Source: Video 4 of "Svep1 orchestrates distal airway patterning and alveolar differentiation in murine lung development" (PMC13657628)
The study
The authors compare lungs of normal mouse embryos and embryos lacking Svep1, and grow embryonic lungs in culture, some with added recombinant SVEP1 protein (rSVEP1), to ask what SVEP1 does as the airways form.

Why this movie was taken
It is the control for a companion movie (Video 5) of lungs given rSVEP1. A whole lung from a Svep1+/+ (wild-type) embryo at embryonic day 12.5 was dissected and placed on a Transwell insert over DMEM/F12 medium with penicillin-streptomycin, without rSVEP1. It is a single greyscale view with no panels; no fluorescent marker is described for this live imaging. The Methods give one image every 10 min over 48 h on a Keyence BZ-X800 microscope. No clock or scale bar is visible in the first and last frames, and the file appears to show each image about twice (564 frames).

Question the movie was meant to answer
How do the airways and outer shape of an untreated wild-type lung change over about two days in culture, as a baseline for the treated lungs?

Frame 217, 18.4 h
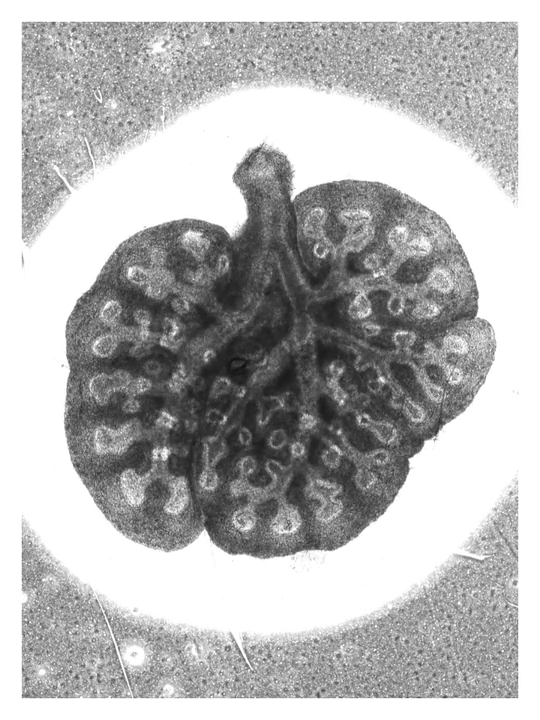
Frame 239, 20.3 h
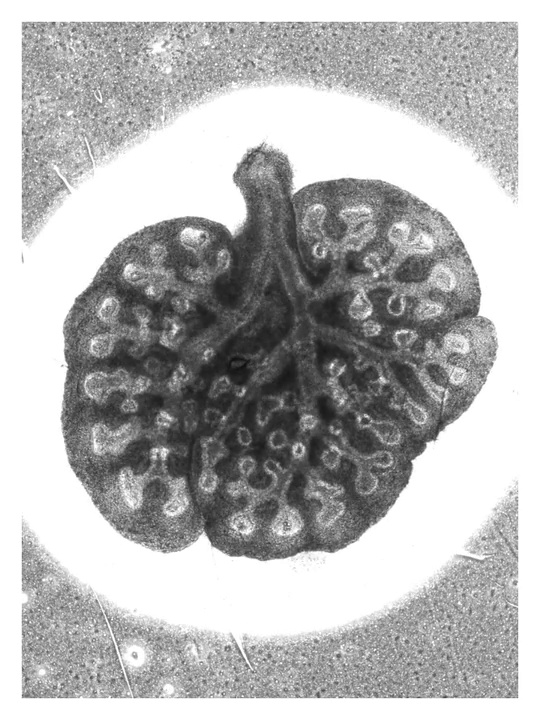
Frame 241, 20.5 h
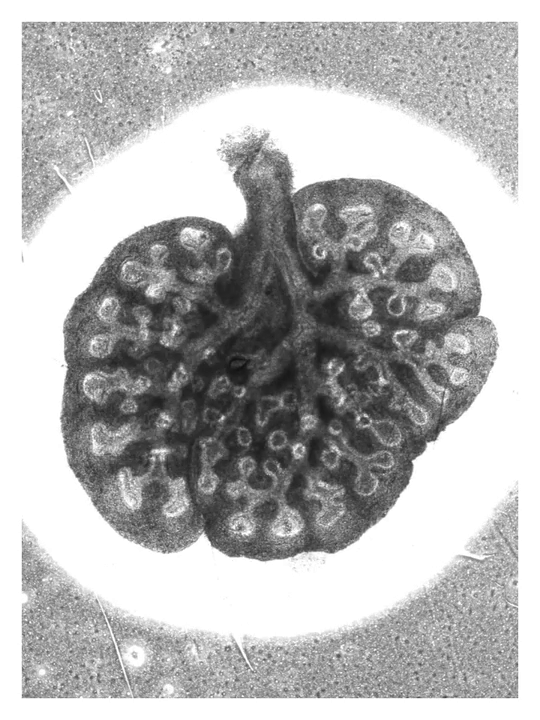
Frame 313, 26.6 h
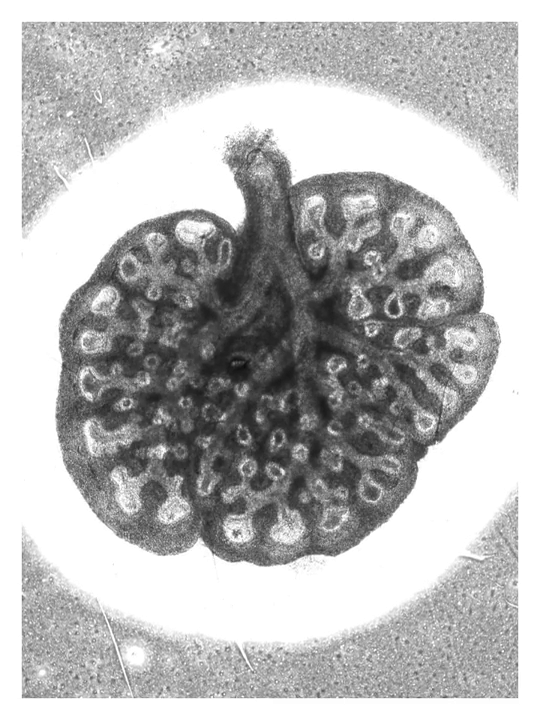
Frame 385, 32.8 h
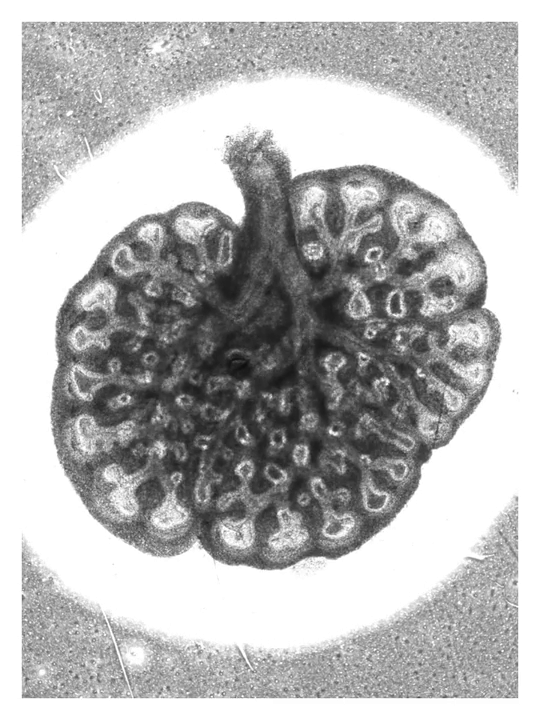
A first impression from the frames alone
One lateral tip stays in a two-cornered, flat-ended state for about a day before its wall folds inward. The tip has two corners and a nearly straight outer wall by about 16-18 h. It keeps that shape until about 42 h, then the outer wall bends inward and the lumen becomes kidney-shaped by 45-48 h. Neighbouring tips a few tip-widths away split much earlier. Widening and clefting therefore look like separable steps, with a stable intermediate between them. A late trigger such as smooth muscle, matrix, crowding or lost restraint could start the cleft; this is inference. A bifurcation hidden out of plane during the plateau is possible.

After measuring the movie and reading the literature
One airway tip stays flat long before folding
In one cultured normal mouse embryo lung, one of four airway tips looked at closely kept a nearly straight end for about a day while it went on widening and advancing, and then its inner wall folded inward within a few hours, a slow example of the flatten-then-cleft sequence already described for lung tips.

Two limits come first. The test that would settle this, 3D imaging of the tip, cannot be run on a single-plane movie; and the long flat phase was found in 1 of 4 left-lobe tips looked at closely here and 0 of 1 tip measured in Video 1.

Airway tips in embryonic lung split by swelling, flattening and clefting. The question was whether one tip in this untreated explant lingers at the flat stage for about a day.

In the plane of focus it does. The tip has two corners and a nearly straight outer wall by 16-18 h. Its luminal wall stays slightly convex, -0.7 to -1.7 px, in every time bin to 41.5 h, then bends inward by 43-44.5 h (+1.7 px). Shifting the trace ends by 3 px never makes the plateau inward. A second tracer puts the onset slightly earlier, so 40-43 h is the fair range, and it fails after 44.5 h. The kidney-shaped lumen at 45-48 h is clear by eye.

The tip was not static: its end lengthened from about 23 to 41 px by 37.5 h and advanced about 26 px by 40 h. At 30-38 h its lower half lost focus while the upper half looked like its own lumen, so branching in depth is possible. The fold is luminal; the outer limit of the pale band stays convex. A true cleft and an infolding of a narrowing lumen cannot be told apart, and no split is seen. Of the neighbours, the next caudal tip lobes by 24-28 h, but the mid-lateral tip folds only about 3-5 h earlier than the target (by eye).

Video 1 shows the ordinary version: one tip passes gradually from convex through flat (about 27 h) to a deep cleft by 35 h, with only about 3 h near zero curvature. The target's ridge tracer also detects that cleft, with timing errors of a few hours. Video 5 tips stay broad without clear clefts, by eye; Videos 2 and 3 were not tested.

The source text read calls this movie normal branching and does not discuss a flat stage; no figure could be opened. The order of events is known: a review describes dilation, flattening, cleft initiation and deepening in E12 explants, with muscle at the future cleft and its necessity disputed.

My reading is a slow planar bifurcation, about 60%, possibly mixed with out-of-plane branching. That flattening and clefting are distinct steps is already published; only the dwell at one tip is left as new. The trigger is untested, and a candidate dark focus failed as a predictor.

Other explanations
(1) Out-of-plane branching during the plateau, about 45% as a contributor (not exclusive). For: lower half dims and blurs at 30-38 h, then recovers. Against: the in-focus outer wall stays straight. Undecidable in one plane.
(2) Luminal narrowing or infolding, by fluid loss or muscle contraction, without a true basal cleft, about 30%. For: outer band boundary stays convex; the lumen is narrow and scalloped on both sides at 43-48 h, and other tips are folded then too. Against: the same kind of fold went on to a split in Video 1. Pressure not measured.
(3) Rising sharpness revealing an older fold, about 10%. For: lung sharpness rises. Against: wall crisp and straight at 20-30 h and convex under both tracers.
(4) Late local trigger (muscle, matrix, crowding): cannot tell. A dark focus outside the wall peaked near 30 h and was gone near 40 h, before the fold, so it does not predict it.

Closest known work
PMC7835514 (opened), a review citing Kim et al., 2015: time-lapse of E12 explants gives four steps, dilation, flattening of the distal edge, cleft initiation at the midline, cleft deepening; smooth muscle is found at future cleft sites before the cleft and clefts fail without it, while Young et al., 2020 dispute that need. Same: preparation, stage, order of shapes, distinct flattening and clefting steps. Left as new: only the length of the flat stage at one tip, beside one neighbour that lobed much earlier; the passage gives no duration. Kim et al. was not found in the search and not opened, and may report durations. PMC11364422 (curvature-dependent ERK) and PMC10300433 (mammary bifurcation) were seen as openings only.

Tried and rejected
Dark focus as precursor: noisy, gone by about 40 h. Ridge tracer on the mid-lateral tip jumped walls after 28 h, so neighbour timings are by eye and the 3-5 h difference is approximate. Edge tracer on the target failed after 44.5 h, and on Video 1 at 34.6 h (-0.6 against a visible cleft); ridge tracer on Video 1 was erratic at 26-29 h. In Video 1 the change is gradual, with about 3 h near zero curvature, which does not support a stable flat intermediate there. The first reader's 'keeps that shape' was narrowed to 'edge stays nearly straight while width grows'.

